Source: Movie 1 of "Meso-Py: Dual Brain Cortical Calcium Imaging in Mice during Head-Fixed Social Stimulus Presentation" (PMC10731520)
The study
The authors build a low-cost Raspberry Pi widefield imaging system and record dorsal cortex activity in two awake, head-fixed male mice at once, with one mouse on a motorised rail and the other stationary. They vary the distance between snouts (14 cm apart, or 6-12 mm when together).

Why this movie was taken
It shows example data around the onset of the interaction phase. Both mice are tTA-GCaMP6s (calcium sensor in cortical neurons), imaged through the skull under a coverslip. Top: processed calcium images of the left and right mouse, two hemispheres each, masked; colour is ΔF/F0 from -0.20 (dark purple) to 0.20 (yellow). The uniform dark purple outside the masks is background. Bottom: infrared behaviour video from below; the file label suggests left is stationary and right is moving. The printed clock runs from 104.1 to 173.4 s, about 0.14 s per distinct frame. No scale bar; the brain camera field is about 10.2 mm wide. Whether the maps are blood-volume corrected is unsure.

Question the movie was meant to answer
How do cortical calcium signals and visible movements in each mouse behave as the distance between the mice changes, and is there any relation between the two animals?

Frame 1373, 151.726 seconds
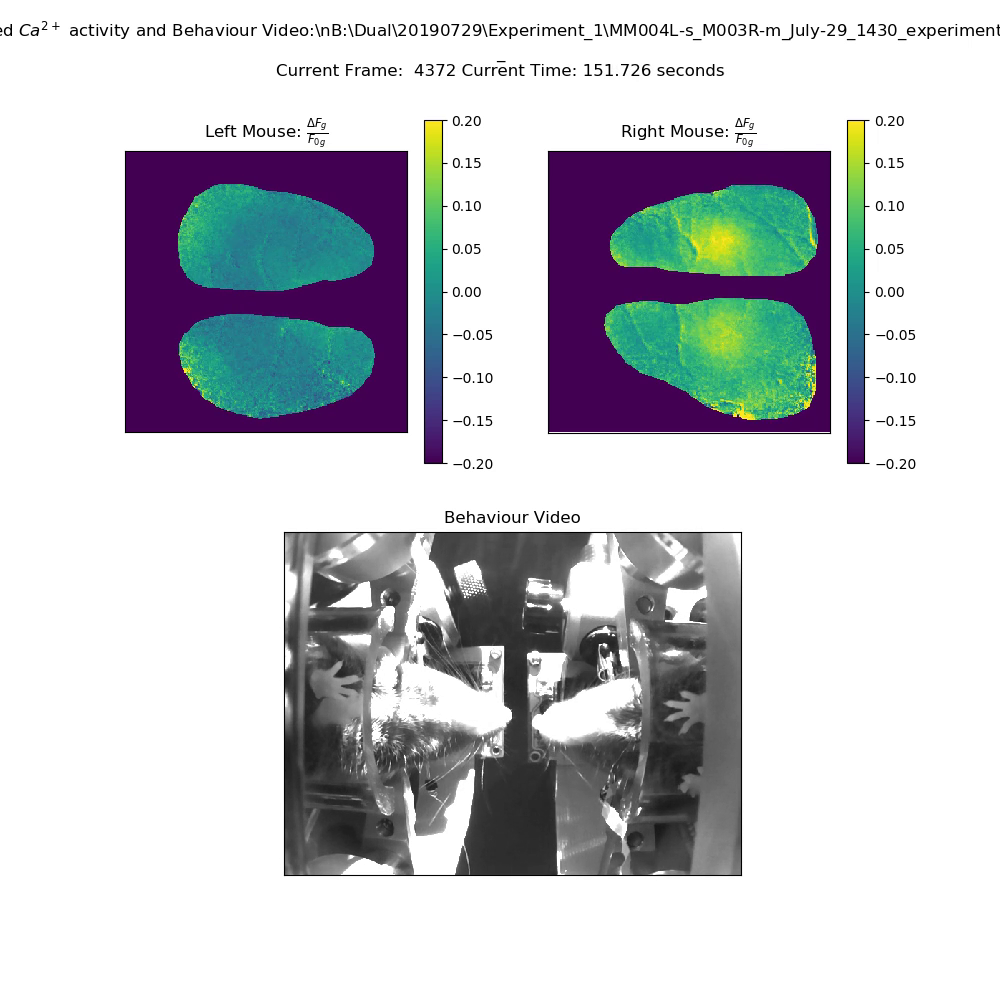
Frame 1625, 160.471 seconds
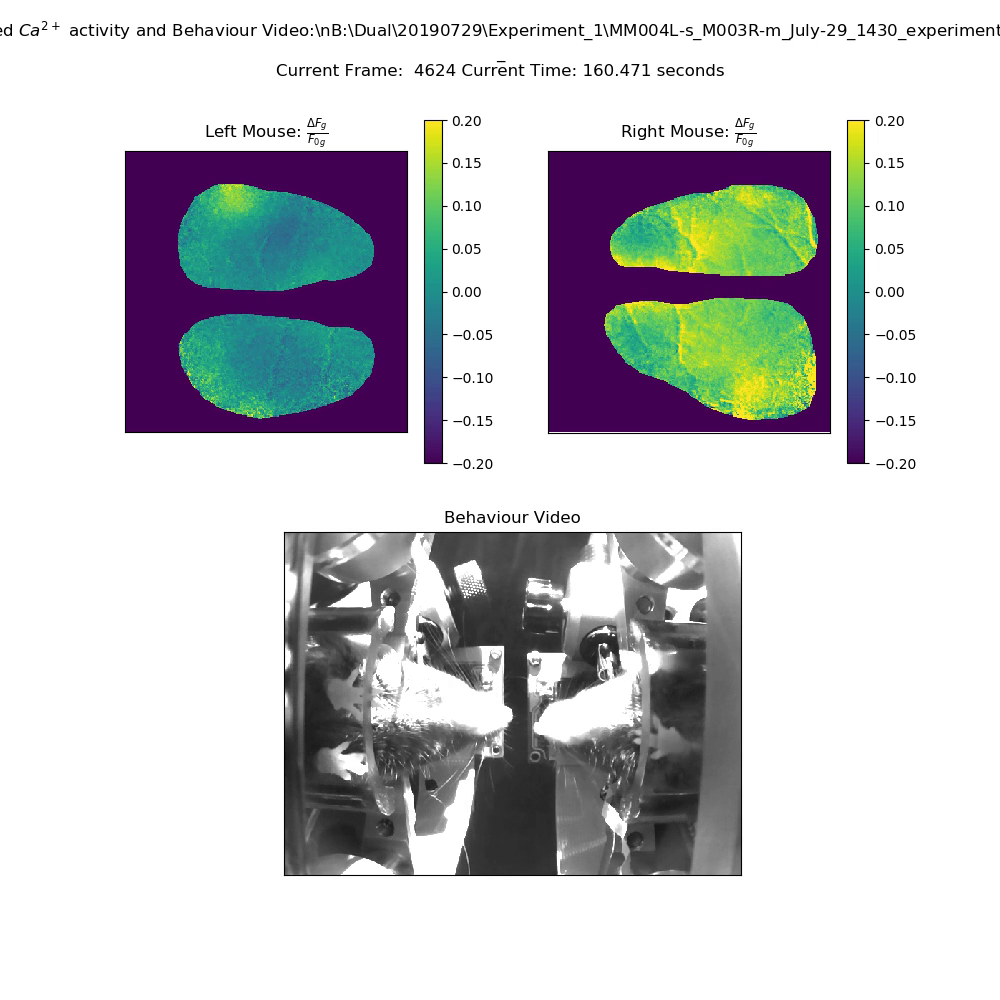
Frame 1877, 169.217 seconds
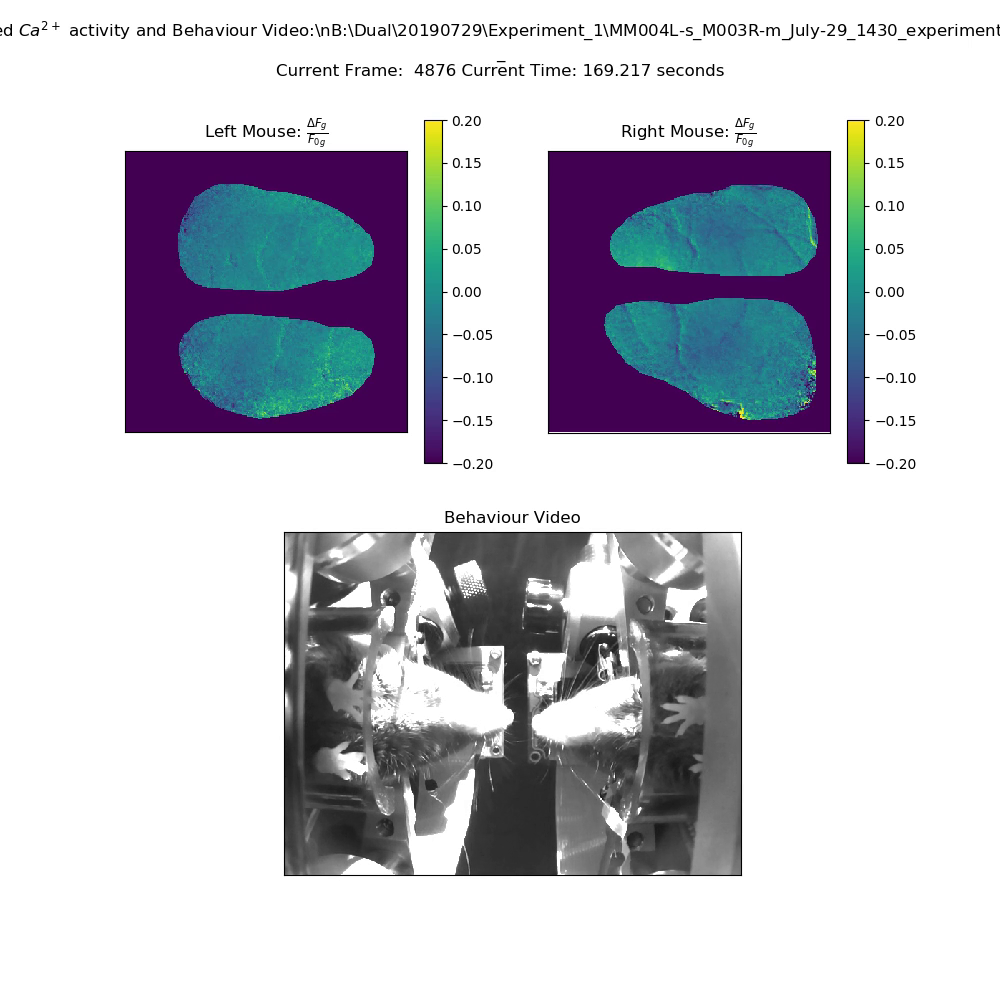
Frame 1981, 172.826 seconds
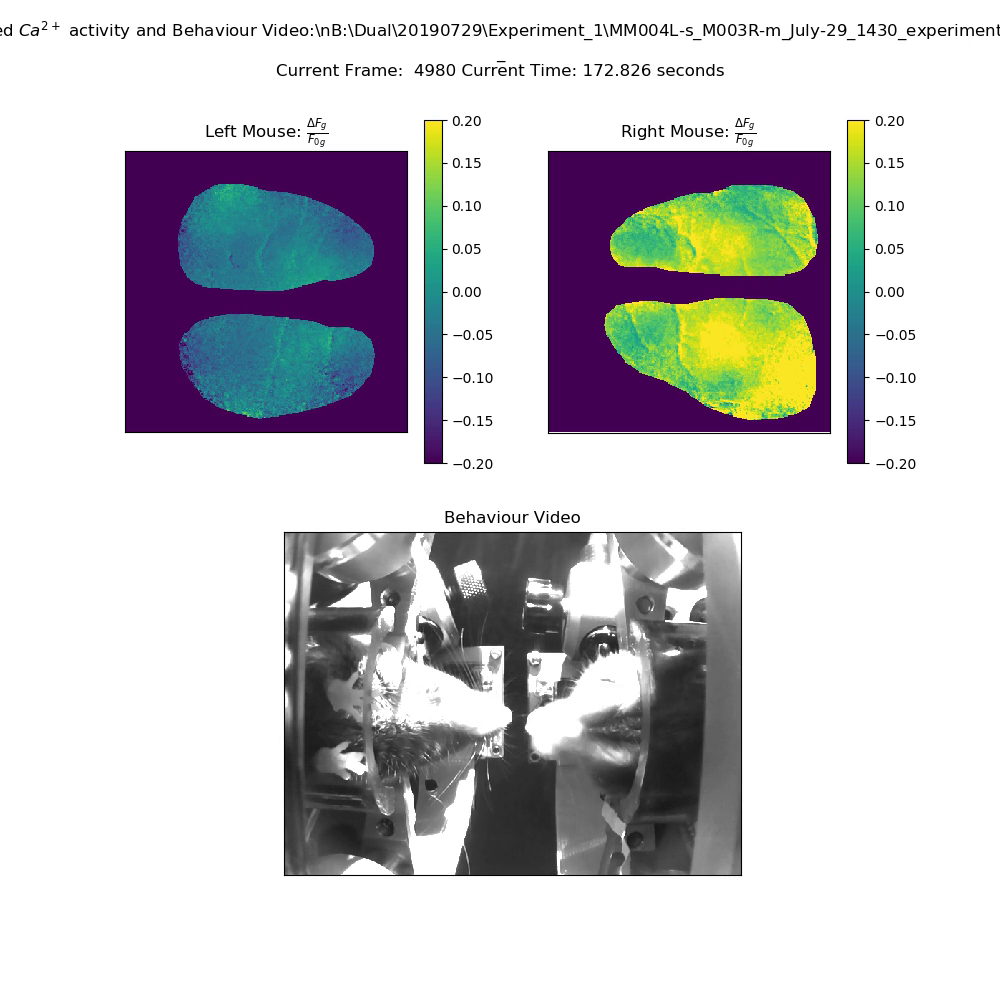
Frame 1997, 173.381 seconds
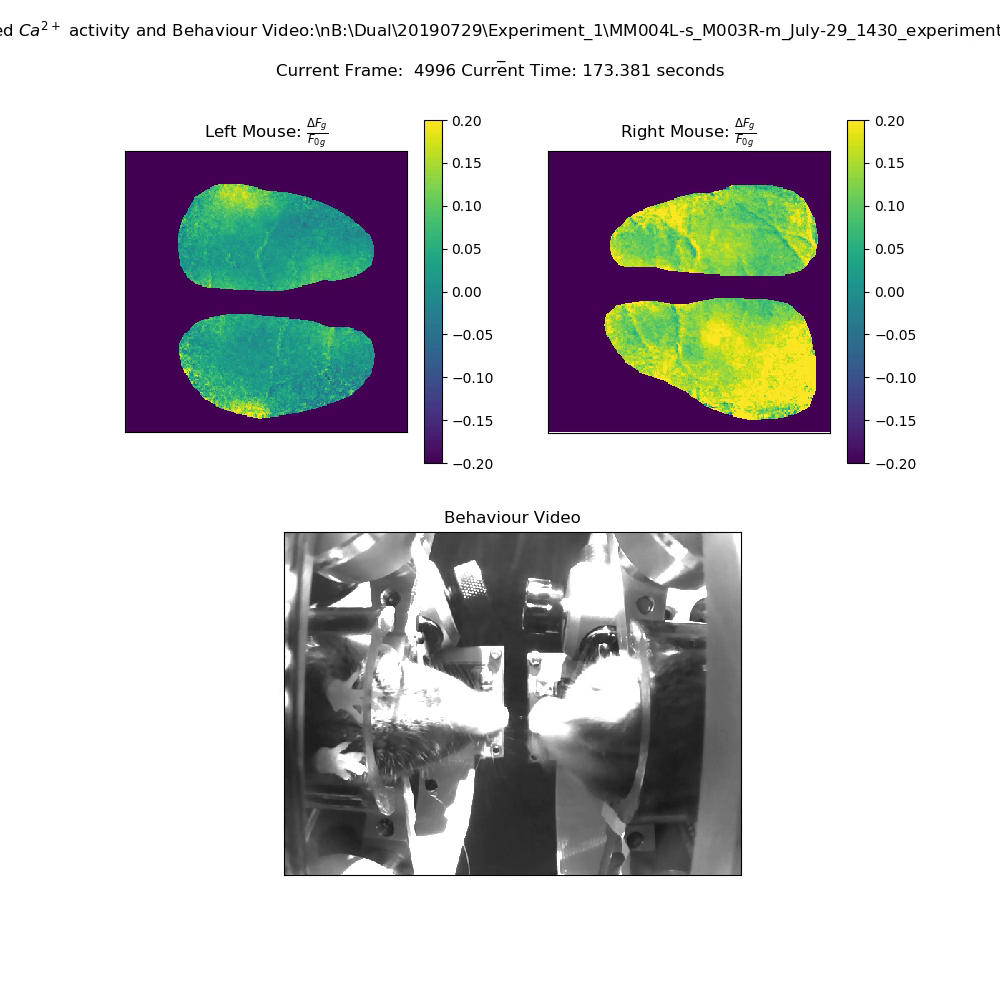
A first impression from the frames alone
Focal posterior-lateral activation in the still-pawed mouse during its partner's movement bout. Seen in the frames: while the partner's central and lateral cortex is strongly active and its forepaws move (159.5-164 s), the stationary mouse keeps its forepaw posture and activates mainly posterior-lateral patches, with central cortex near or below baseline. Its own large bouts look different, being central-to-posterior. The patches fade when the partner settles, and similar ones return at 173.4 s during the partner's next bout. Inference: this could be a sensory (visual, auditory or whisker) response to the partner's movement. The stationary mouse's own facial twitches near the patch peaks remain a competing explanation.

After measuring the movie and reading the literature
Still mouse's side cortex lights as partner paddles
In both of a partner's two large paw-movement bouts, a patch at the back and side of each half of the other head-fixed mouse's cortex lit up; its paws were quiet in the first, but its own small face movements may contribute, and the original paper already maps this pattern.

Two things first. The decisive tests (a barrier in this pair, single whisker contacts, sound) cannot be run on this movie. And one test went against a pure partner effect: inside the main bout, quick rises of the patch follow the mouse's own face (r 0.56), not the partner's paws.

The observation itself holds. From 160.05 to 164.77 s the posterior-lateral cortex of the stationary mouse rises on both sides, to means of +0.11 and +0.16 ΔF/F, with central cortex slightly below zero. Its paws hold one posture while the partner paddles. Its own large bouts look different, central to posterior.

How general is it? In this trial the partner made five paw bouts. Both large ones brought a clear focal rise; none of the three small ones did, and in one of them the patches did not rise. In the second large bout the patch stepped up only after more than a second of partner movement, as the stationary mouse's own face and paw moved. So only one bout has quiet own paws throughout. Across the contact period the patches do follow partner paw motion (r 0.75 and 0.71), and the partner term adds to own movement even with the main bout left out (R2 0.24 to 0.52). With a signal that stays correlated for about 2 s, the shift tests are supportive only. Conversely, own-face movement alone is not enough: two events with the partner nearly still gave no focal patch.

The best reading is contact between the whiskers of two mice, with the partner setting the sustained level and the mouse's own face movements adding steps. That is inferred. Own whisking alone remains a serious rival, and sound is untested. Vision is unlikely under infrared light.

The source paper already holds the result. It reports that partner forelimb or whisker movements co-vary with posterolateral cortex near the whisker network, and Fig 4f plots the paired spots, with related maps in additional mice. The spot is missing with a mesh, though other weak partner variance remains there. Its maps for own whisking together show a similar place. All figures and extended figures were opened.

Verdict: a real, well-visible example of a result that the paper analyses and plots. The reader's suggestion of a sensory response to the partner is partly supported; the doubt about the mouse's own facial twitches was justified and is not removed. Interest is low.

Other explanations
1. The mouse's own whisking or facial twitches alone (about 22%). For: increments follow own face at lag 0 (r 0.56 in the bout, 0.45 overall); both onset peaks and the last-bout step coincide with own movement; in one mesh mouse a 'whisk alone' map has a similar posterolateral spot. Against: own-face events with the partner nearly still were not focal in 2 of 2; own terms alone explain R2 0.11-0.22 against 0.76-0.85 with the partner. Own-whisker energy is near zero correlation (-0.07/0.05) but is a poor measure at this frame rate, so this does not exclude whisking.
2. Sound of the partner's paddling (about 10%; untested). For: lateral, bilateral, sustained. Against: a mesh passes sound, yet the posterolateral spot is missing there; no ultrasonic calls in the paper's example, which shows only 40-100 kHz, so audible paw noise is untested.
3. Vision (about 4%). For: in the lower hemisphere the patch extends to posterior cortex, and one mesh mouse has posterior partner-forelimb variance on one side. Against: infrared light; the main peaks are lateral.
4. Optical, blood-volume or edge artefact (about 4%). For: the lower patch touches the mask edge. Against: matched sites on both sides, reflectance subtraction, and no interanimal correlation in GFP mice (n=4 trials), though that control is of global signals and not of this patch.

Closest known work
PMC10731520 (opened; source paper) is the nearest: the same posterolateral signal for partner forelimb, by regression over many trials, with mesh controls. Left as new: only a visible single-bout example, and the detail that quick patch rises follow the mouse's own face (one trial, not tested further).
PMC6789031 (opened in passages): rat units in barrel, auditory and frontal areas change in social facial touch, and it cites earlier barrel-cortex work in which responses do not correlate with whisker movements. Differs: freely interacting rats, single units, aligned to touch.
PMC12085590 (opened in passages): head-fixed mice, vS1 units prefer social over object touch. Differs: Neuropixels, partner moved by a platform.
PMC4270083 (abstract only): rat auditory cortex in social touch; relevant to the sound rival.

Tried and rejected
Rejected: duplicated stored frames and saturation; own paw movement as the cause of the main bout; a global arousal rise (central cortex stays below zero); the correlation resting on one bout alone. Dropped from my first version: 'whenever the partner paddled' (2 of 2 large but 0 of 3 small bouts were clear), and near-exclusion of own facial movement. Lateral patches during the approach (134.5, 140.7 s) look similar but exceed the contrast threshold for single frames only, with peaks further forward; they show that a lateral patch can appear before the mice are fully together. Not resolved: active against passive contact.

